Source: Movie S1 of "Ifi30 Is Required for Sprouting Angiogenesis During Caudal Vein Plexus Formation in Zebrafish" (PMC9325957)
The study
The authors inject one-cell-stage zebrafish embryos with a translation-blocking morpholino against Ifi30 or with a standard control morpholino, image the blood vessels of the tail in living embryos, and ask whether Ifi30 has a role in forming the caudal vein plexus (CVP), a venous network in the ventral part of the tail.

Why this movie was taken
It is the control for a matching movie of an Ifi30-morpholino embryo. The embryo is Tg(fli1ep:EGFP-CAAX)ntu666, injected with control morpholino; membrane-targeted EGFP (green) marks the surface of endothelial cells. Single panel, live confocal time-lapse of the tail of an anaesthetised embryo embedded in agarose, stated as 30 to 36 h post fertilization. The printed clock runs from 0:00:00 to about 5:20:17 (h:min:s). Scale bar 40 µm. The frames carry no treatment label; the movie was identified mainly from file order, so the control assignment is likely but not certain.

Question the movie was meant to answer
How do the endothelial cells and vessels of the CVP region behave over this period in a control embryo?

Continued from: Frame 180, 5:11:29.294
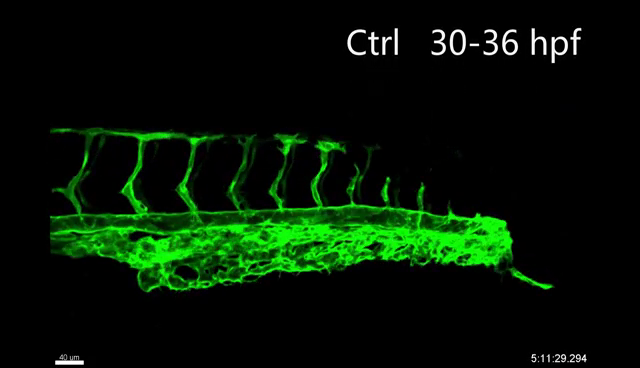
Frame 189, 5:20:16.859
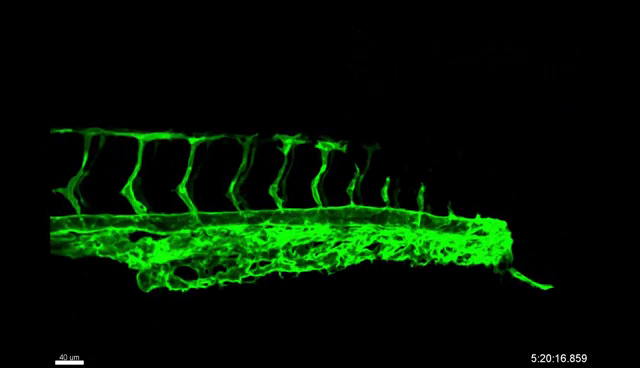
The two networks finish the movie in different states: the venous cells are remodelling a connected plexus, while the arterial network is still being built from head to tail. In this last step of about nine minutes little changes. The anterior loop stays enclosed, and short points, probably filopodia, still fringe the ventral edge without moving it. The youngest arterial sprouts keep their height to within a few micrometres, the bud's fine process shows no further advance, and the newest T remains unjoined.

The anterior dorsal longitudinal vessel looks connected across three sprouts, and a very faint thread now reaches from the third toward the formerly forked sprout, so the next link may be starting.

Over 5 h 20 min, this control built its CVP mainly by probing, sideways joining and reshaping of meshes. The anterior and middle plexus deepened by only 10 to 20 µm, nearly all within the first two hours; the younger bed near the tail tip deepened by 25 to 30 µm. Whether Ifi30 is needed for these steps requires the matching morpholino embryo.

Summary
Two endothelial networks form side by side. In other zebrafish work, VEGF mainly drives arterial intersegmental sprouts and BMP the venous sprouts that build the CVP. At 0:00 the anterior venous bed was already a mesh with a spiky ventral edge. Venous tip cells then reached around avascular gaps. One anterior loop was arching by 1:07, met its neighbour at about 1:41, had a smooth rim by 1:49 and stayed open to 5:20. A mid-plexus arch also closed by about 1:41, a second anterior loop by 1:58, and similar joining spread, less certainly, toward the tail tip by 3:05. Older gaps then shrank as probing continued. The anterior and middle plexus deepened by 10 to 20 µm, nearly all before 2:00; the bed near the tail tip gained 25 to 30 µm, partly perhaps as the tail straightened.

Arterial sprouts matured from head to tail. The first T linked to the sprout behind it from 1:16 and to the one in front by fine bridges at 1:49, looking continuous by about 2:30. Younger sprouts formed Ts by 3:22, touched briefly through a thread at 4:21 to 4:29 and remained unjoined; the most posterior stayed short at 5:20.

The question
The movie answers the question partly. In this control, venous cells extend and retract filopodia, join neighbours sideways, enclose avascular gaps and then reshape or close the meshes, while arterial sprouts climb and spread along the body axis. The clearest evidence is the anterior loop: open at 1:16, meeting at 1:41, smooth by 1:49 and still enclosed at 5:20. The mid-plexus bridge at 2:48 to 3:05 supports the same process. Joins near the tail tip are less certain because projected vessels overlap. Membrane EGFP does not show flow, junctions or reliably lumens, and cells cannot be counted. The matching morpholino movie shows shorter arterial sprouts and a smoother ventral edge with a few large loops that persist, but one embryo of each kind cannot establish a role for Ifi30. Earlier work places ifi30 in the vascular niche of this tissue, recycling glutathione (PMC8302694).

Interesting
First, several long ventral spikes retracted (1:33, 2:06, 2:39 and 4:37), while sideways contacts made lasting rims. Ventral guidance may be weakening, or neighbour contact may stabilise protrusions. I am fairly sure of the retractions, less of the cause. Tracking every protrusion with a VE-cadherin reporter, with and without BMP inhibition, would test this.

Second, meshes shrank at different rates. The anterior loop went from about 740 µm² at 1:49 to 430 by 3:05, then steadied; the mid-plexus gap fell from about 400 at 2:06 to 70 at 5:20; the triangular gap vanished by 3:22; and the second loop broke into small openings by 3:05. Widening vessels may squeeze the gaps, or cells may spread over them. In perfused wild-type embryos most larger meshes grew over 28 to 48 hpf, whereas all those measured shrank without heartbeat (PMC10706262), so weak flow under anaesthesia is a further possibility. The shrinkage is clear; the cause is a guess. Red-cell imaging with a lumen dye would separate these.

Third, at one posterior level the faint, probably opposite-side sprout formed a crossbar by 4:12, while its near-side partner is still shorter at 5:20. Left and right sprouts may advance independently. I am moderately sure they are a pair. Depth-coded stacks from several embryos would confirm the pairing, and whether one side leads consistently.

